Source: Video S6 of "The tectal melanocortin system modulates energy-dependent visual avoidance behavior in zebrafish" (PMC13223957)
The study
The authors ask whether melanocortin signalling, a hypothalamic system linked to energy state, acts on visual centres of larval zebrafish and on how larvae respond to small objects. They compare fed and starved larvae, and larvae with the receptor Mc4r disrupted.

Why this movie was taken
It is an example from the feeding assays with live prey of different sizes. A single 7 days post-fertilization larva (about 3.5-4 mm long) is in a round chamber 20 mm wide and 2.5 mm deep, lit from below by a ring light, with rotifers (Brachionus plicatilis) added after 15 min of acclimatization. Animals look bright on a dark background; colours are not stated to report any marker. Single panel, recorded at 35 frames per second and shown in real time. No clock or scale bar is visible in the frames supplied. The genotype and feeding state of this larva are not stated.

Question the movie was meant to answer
How does the larva behave towards the rotifers around it?

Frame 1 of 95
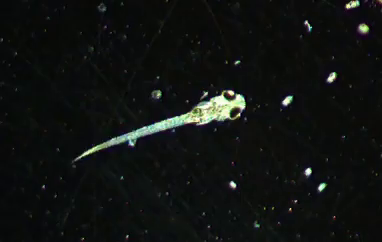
A zebrafish larva at 7 days is a visual hunter. Its retina sends the image of small moving objects to the optic tectum and pretectum, and hindbrain and spinal circuits turn that output into eye movements and discrete tail-driven bouts. In other work, a hunt begins when both eyes rotate nasally, bringing prey into binocular view, and continues with orienting turns, approaches and a strike (PMC4386024). Large or looming objects tend to evoke avoidance instead. The study asks whether hypothalamic melanocortin signalling through Mc4r shifts this balance with energy state, so rotifers serve here as live targets of a particular size, swimming with their ciliary crown.

The larva faces open water with several rotifers ahead and to its right. The nearest frontal one lies about a quarter of a body length beyond the snout, slightly right of the body axis. By body-length scaling it is roughly 0.25 mm long, so it probably subtends more than 10° at the eye, large for prey. The long axes of the two eyes already converge by about 60°, against about 25° in the companion-clip larva before it starts hunting paramecia, so this larva is very probably mid-hunt when the movie opens. The trunk is nearly straight and the tail curves gently to the right; one frame cannot tell a resting posture from part of a bout. Genotype and feeding state are unknown.

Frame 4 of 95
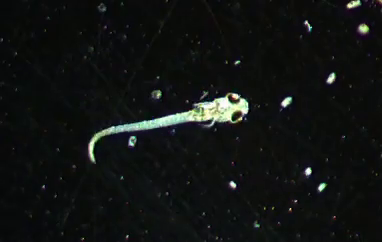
The larva has begun a bout that turns it toward the frontal rotifer. After almost no movement for two frames, its pectoral fins swing out and the trunk begins to flex. One frame later (about 30 ms) the caudal tail is hooked sharply to the right, while the trunk stays fairly straight. The head advances only slightly and rotates about 7° rightward, bringing the rotifer close to the midline. The prey hardly moved, so the larva's own turn produced this alignment.

Bending confined to the caudal tail resembles the J-turn of zebrafish hunting, in which tectal and pretectal output is thought to drive hindbrain reticulospinal neurons that recruit caudal muscle on one side. Such fine steering centres prey without pushing much water at it. The spread fins probably stabilise or brake the body. The small rotation and slight advance argue against an escape, though 35 frames per second can miss tail half-beats. The eyes stay converged at 60-65°, as expected in a hunt.

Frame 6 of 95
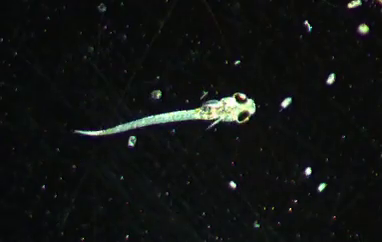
The larva now turns its steering bend into a slow forward approach. Over about 57 ms the caudal hook unwinds and the tail tip begins to curl leftward while the body in front of it still bends gently right, consistent with a low-amplitude undulation passing tailward. The snout advances about 4% of body length, leaving roughly 15% (about 0.5 mm) to the rotifer, which barely moves and stays near the midline.

The pectoral fins alternate: the left swings out first, then folds as the right extends. This revises my earlier suggestion of braking: the fins are beating in a left-right rhythm, as in slow larval swimming elsewhere, where they accompany axial bending. Hindbrain and spinal circuits are probably driving both weakly, because motor neurons for slow muscle are recruited first at low speeds. Creeping forward would limit the water disturbance that could alert or push away prey. The eyes still look converged, so a continuing pursuit is likelier than routine swimming, but no strike is visible.

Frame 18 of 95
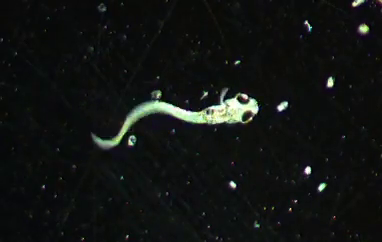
The larva pauses after its first approach, then launches a second, much stronger bout at the same rotifer. For roughly 230 ms the trunk lies straight, the pectoral fins stay folded and the head holds its aim, while both eyes stay converged at 60-70°. Such pauses between bouts probably let tectal and pretectal circuits re-sample prey position while self-motion is low.

A leftward curl of the tail tip then opens the new bout, followed one frame later by a right-hand tail hook, and within about 57 ms of the first curl the trunk and tail form a large S. The fins alternate again, right then left. Axial muscle on opposite sides is probably contracting at different body levels, with faster motor units added to the slow ones. The snout has barely advanced, and the rotifer's own drift of about 0.3 mm/s contributes to narrowing the gap to about 10% of body length.

The S posture resembles the build-up to a capture strike described elsewhere (PMC3281131), but a vigorous approach is also possible. The small leftward head yaw, probably recoil, argues against an escape. No capture is visible.

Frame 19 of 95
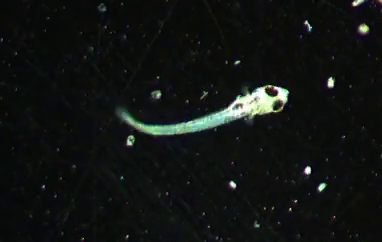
The larva releases the S-bend into a fast forward lunge that carries its head over the rotifer's last position. In one frame (about 29 ms) the snout advances roughly 18% of body length, about 0.7 mm, far more than any earlier movement. The trunk straightens while the tail curls left, consistent with the anterior bend having travelled tailward as a propulsive wave. Fast axial muscle is probably now recruited strongly by the hindbrain and spinal cord, trading stealth for speed. This favours the strike reading over a slow approach.

The snout, blunt until now, is drawn out into a projecting tip, probably because the jaws open and protrude; the larva in the companion paramecium clip shows a similar, clearer change in its own strike. The swim bladder showing on the left flank means the body has also rolled, which may exaggerate the shape. The eyes are still converged.

The target rotifer is no longer visible, whereas neighbouring ones have barely moved. Its last position now falls under the right eye, at the edge of the head. It may have been engulfed by the larva's forward motion, perhaps with suction, but it could still be hidden below the head or pushed aside. The head has yawed about 10° further left, so a glancing contact or miss is also possible.

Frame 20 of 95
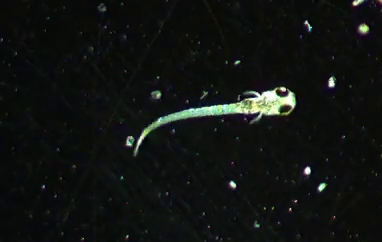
The larva ends the lunge and at the same moment drops its predatory gaze: the eyes swing apart from about 65° of convergence to about 26° within one frame (about 29 ms). In other work larvae hold high vergence until after the final strike, and a divergent saccade accompanies a capture swim or an aborted hunt (PMC7618497), so oculomotor circuits have probably switched out of hunting. This alone does not say whether the prey was taken.

The caudal tail sweeps from a left curl to a right bend in the same interval, so the opposite-side axial muscle is probably now active. The head yaws about 14° rightward, undoing the leftward swing, and forward progress drops from about 18% to about 5% of body length. Both pectoral fins now stand out together as symmetrical arcs, unlike the alternating beat of the approach. This synchronous spreading probably brakes and steadies the body, as described after capture strikes elsewhere (PMC3281131).

The target rotifer has not reappeared around the head, which makes capture likelier, though it could still lie hidden beneath it. The snout returns from tapered to blunt, consistent with the jaws closing; the swim bladder's disappearance from the left flank shows that the body also rolled back upright.

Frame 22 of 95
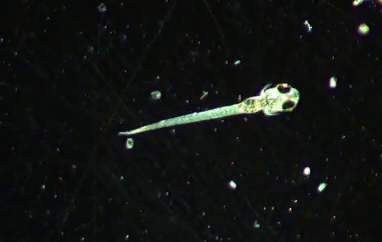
The larva brings its lunge to a near halt, with one last tail recovery and a paired-fin stroke. Over about 57 ms the right-bent tail swings back in line, most of it within the first 29 ms, and the tip ends slightly leftward. The head yaws left by roughly 5°, probably recoil, while the snout gains only about 2% of body length.

Both pectoral fins sweep forward together, from trailing behind their bases, through straight out, to lie beside the head. That motion pushes water forward and strengthens the braking reading. Fin motor neurons on both sides are probably active together, unlike during the alternating approach.

The eyes hold their new, unconverged angle of about 26°, so the change at the end of the lunge was a lasting switch of gaze rather than a flicker, and the hunt has probably ended. The target rotifer is still absent around the head, so capture grows likelier, but swallowing is not visible and concealment remains possible. The rotifer-sized object beside the tail barely moves as the tail crosses its position, suggesting it lies at another depth.

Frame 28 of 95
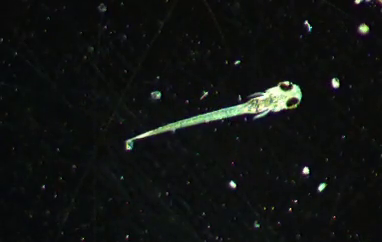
The larva finishes its attack and comes to rest, holding position for what is probably an interbout pause. Both pectoral fins sweep back together from beside the head within about 29 ms, fold partly by the next frame, and then trail along the flanks with little change. This looks like the recovery phase of the braking stroke: the snout gains only about 1% of body length over roughly 170 ms, so the backward sweep adds little net thrust. The head yaws about another 7° left, mostly in the first 90 ms, while the caudal tail relaxes into a shallow right curve, as expected when axial motor drive fades and momentum dissipates.

The attacked rotifer has still not emerged, which further favours capture, although swallowing cannot be seen. Another rotifer lies almost straight ahead, about a fifth of a body length away, and has been within a few degrees of the midline since the larva stopped. The eyes remain unconverged at 25-30°, far below their angle before the strike, so the larva has not taken this rotifer as a new target.

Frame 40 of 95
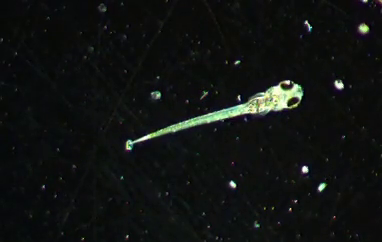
The larva stays in its post-strike pause, with axial swimming motor drive probably near silent. For most of roughly 340 ms the trunk and tail hold their line and the snout shifts by less than about 1% of body length. The pectoral fins settle closer to the flanks, the right more visibly, completing their recovery. At the very end the trunk takes on a very slight rightward bow, which could be the first flexion of a new bout but is too small to call.

The rotifer ahead drifts slightly away at roughly 0.25 mm/s, probably by its own ciliary swimming, and stays within about 5° of the midline. The larva neither turns nor backs away, and its eyes stay unconverged at 25-30°, so it shows neither pursuit nor avoidance. It may be handling prey or re-sampling the scene, but no jaw movement is resolved.

The attacked rotifer remains unseen. Its last position lies only just inside the right edge of the head, and it had been drifting toward that side at about 0.3 mm/s, so a free rotifer should by now be at least partly in view. Its absence therefore favours capture, although it could have been displaced under the body.

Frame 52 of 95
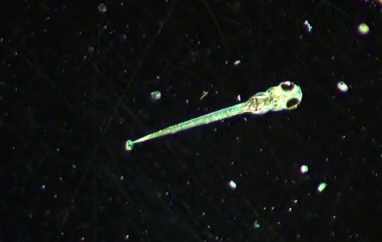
The larva stays at rest for another 340 ms or so, and the slight rightward bow of its trunk comes to nothing: it straightens, returns for a single frame and is gone within about 90 ms instead of growing into a swim bout. The trunk and tail then hold a nearly straight line, the pectoral fins stay folded, and the snout shifts by only about 1% of body length. The bow, which I flagged as a possible first flexion, looks more like brief, weak axial muscle activity than passive recoil, because it recurs.

The rotifer ahead keeps drifting away at roughly 0.25 mm/s, widening the gap slightly to a little over a fifth of body length while staying near the midline. The larva therefore has prey in front of it but shows neither pursuit nor avoidance, and its eyes stay unconverged at 25-32°. Visual circuits have thus not put the eyes into hunting mode for this target; prey handling or a post-strike lull may be holding back the next hunt, or the target may be unattractive. The attacked rotifer has not come into view, so capture remains the likelier outcome.

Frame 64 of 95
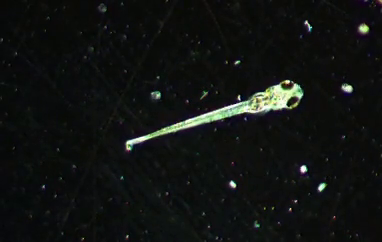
The larva breaks its rest with a brief, weak episode of fin and trunk movement that does not become a swim bout. It is still for about the first 140 ms. The left fin then opens, and at that moment the trunk bows slightly to the right; one frame later the trunk is straight again. The left fin opens a second time, the right fin extends out and back, and by the end both lie close to the body. Opening the fin opposite a body bend is the pattern of slow swimming described elsewhere (PMC3281131), so fin motor neurons are probably active with faint axial drive, too weak to push the larva forward: the snout shifts by only about 1% of body length.

The left flank begins to scatter more light just after the first left stroke and stays bright, which suggests a small roll. Because the stroke comes first, the visible roll cannot have triggered it, and the stroke may have caused it. Stirring water along the skin for gas exchange, as proposed for larval fins (PMC4097112), or an aborted bout also fit.

The rotifer keeps drifting away at roughly 0.3 mm/s and slips slightly right of the midline. The larva makes no corrective turn and its eyes stay unconverged, so pursuit has not resumed, nor is there avoidance.

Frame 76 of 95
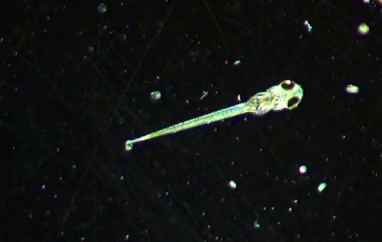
The larva makes a second weak movement, this time led by the right fin, then returns to rest. About 29 ms into the interval the right pectoral fin stands straight out from the body while the left stays near the flank. It folds back over the next 60 ms with the left partly open; meanwhile the trunk bows slightly left and the tail tip flicks left in a brief hook before straightening. The fins then stay close to the body for the remaining 230 ms or so. Right fin out with a leftward bend mirrors the left fin and rightward bow of the earlier episode, so spinal circuits are probably producing faint left-right cycles of the slow-swim pattern, too weak to advance the snout.

The strong scatter along the left flank fades just after the right stroke, consistent with the body rolling back. Balance correction is possible, but the strokes themselves could equally drive the roll, and in other work larvae without pectoral fins keep normal roll stability in slow swimming (PMC4097112).

The rotifer keeps drifting away at about 0.3 mm/s, now roughly a quarter of a body length ahead and about 10° right of the midline. The larva lets it go without an orienting turn or retreat, and its eyes stay unconverged at about 30°. That could reflect a post-strike lull, prey handling or low interest in this target.

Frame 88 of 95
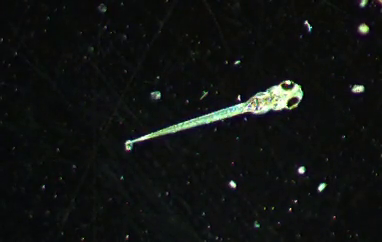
The larva stays at rest for another 340 ms or so, with axial swimming drive probably near silent. The trunk and tail hold their line, the snout does not measurably advance, and the pectoral fins stay folded, so the earlier fin strokes do not recur or build into a bout. The eyes keep a steady angle of about 33°, roughly half their convergence during the hunt, so the larva has not re-entered hunting mode.

The rotifer keeps moving away at about 0.3 mm/s and now lies over a quarter of a body length ahead, still roughly 10° right of the midline. The first target evoked a tail-hook turn from a broadly similar distance and side, so position alone is unlikely to explain the missing response; the eyes were already converged then and are not now. The larva's internal state may have changed, through prey handling or a post-strike lull lasting nearly 2 s since the lunge, but this rotifer's recession could also make it less attractive. Nor does the larva retreat, so avoidance is still not shown.

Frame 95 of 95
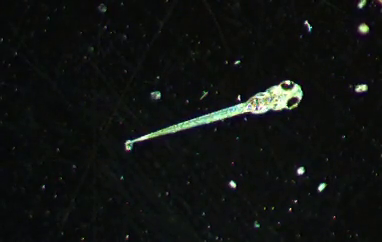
The larva stays in its post-strike rest to the end of the movie, about 2.2 s after the lunge. Over this last 200 ms the trunk, tail and folded fins hold their positions and the eyes stay unconverged at about 34°, so neither axial swimming nor a new hunt is evident. The rotifer ahead continues receding at about 0.3-0.35 mm/s, reaching nearly a third of a body length from the snout and still about 10° to the right.

Over the whole sequence, the larva treats one rotifer as prey: with eyes converged it turns toward it, creeps closer and lunges, then drops convergence and ignores another without retreating. Tectal and pretectal circuits probably classified the first target as worth attacking despite its size; attack history or the second rotifer's recession may explain the later neglect. Capture is likely, because the attacked rotifer would probably have drifted out from the edge of the head in 2 s, but swallowing is never seen. One larva of unstated genotype and feeding state cannot show whether Mc4r signalling shaped either response.

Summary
A larval zebrafish hunts by converting retinal images of small moving objects, through tectum and pretectum, into eye movements and discrete bouts driven by hindbrain and spinal cord. This larva is already hunting when the movie opens, with its eyes converged by about 60°. By 0.09 s a hook of the caudal tail has turned it about 7° toward the rotifer ahead, and by 0.14 s a weak undulation with alternating pectoral fins carries it closer. It then holds still for about 230 ms, probably re-sampling its target. By 0.49 s its body forms a strong S, which it releases by 0.51 s into a lunge of about 18% of body length, probably recruiting fast axial muscle; its snout protrudes, probably as the jaws open. One frame later the eyes swing apart to about 26°. The tail beat reverses and both fins brake together, stopping the larva by about 0.6 s. The attacked rotifer is not seen again. The larva then rests until 2.7 s with eyes unconverged, apart from small fin, trunk and tail-tip movements at about 1.6-1.9 s, while another rotifer recedes ahead without being pursued.

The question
The larva approaches and attacks one rotifer, then ignores another. Frames 1-6 show converged eyes, the orienting turn and slow approach, frame 18 the S-shaped preparation and frames 19-22 the lunge, loss of convergence and braking. Frames 28-95 show no pursuit or retreat. The movie therefore answers the question partly: attack is clear for the first rotifer, and I saw no avoidance. Capture is likely: the snout protrudes in the lunge as it does when the companion-clip larva strikes at a paramecium, and the target, last seen at what becomes the edge of the head, never drifts out in over 2 s. It stays unproven, because swallowing is not resolved and the rotifer could lie under the body. One larva of unstated genotype and feeding state cannot show any effect of hunger or Mc4r.

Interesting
1. Eye convergence collapses from about 65° to 26° within one frame as the lunge ends (frames 19-20), while the companion-clip larva stays converged for about 0.6 s after its strike at a paramecium. Confidence in the change is high; its cause is open. Prey type, strike outcome or individual variation could set when hunting gaze ends. Eye tracking over many successful and failed strikes on both prey would test this.

2. The larva neglects a second rotifer for about 2 s after the lunge, with eyes unconverged. Prey handling, a post-strike lull or the prey's recession could explain this; confidence is low. Virtual prey with controlled motion, presented after successful and failed strikes, would separate these.

3. The resting larva opens its left fin with a faint rightward trunk bow, then its right fin with a leftward tail-tip flick (frames 58-67), like isolated cycles of the slow-swim pattern. Light scatter along the left flank rises after the left stroke and fades after the right, so the strokes may cause the roll rather than correct it. Confidence is moderate for the pattern, low for its function. Fin motor recordings, side-view filming and changed oxygen levels would test whether it serves posture or gas exchange.

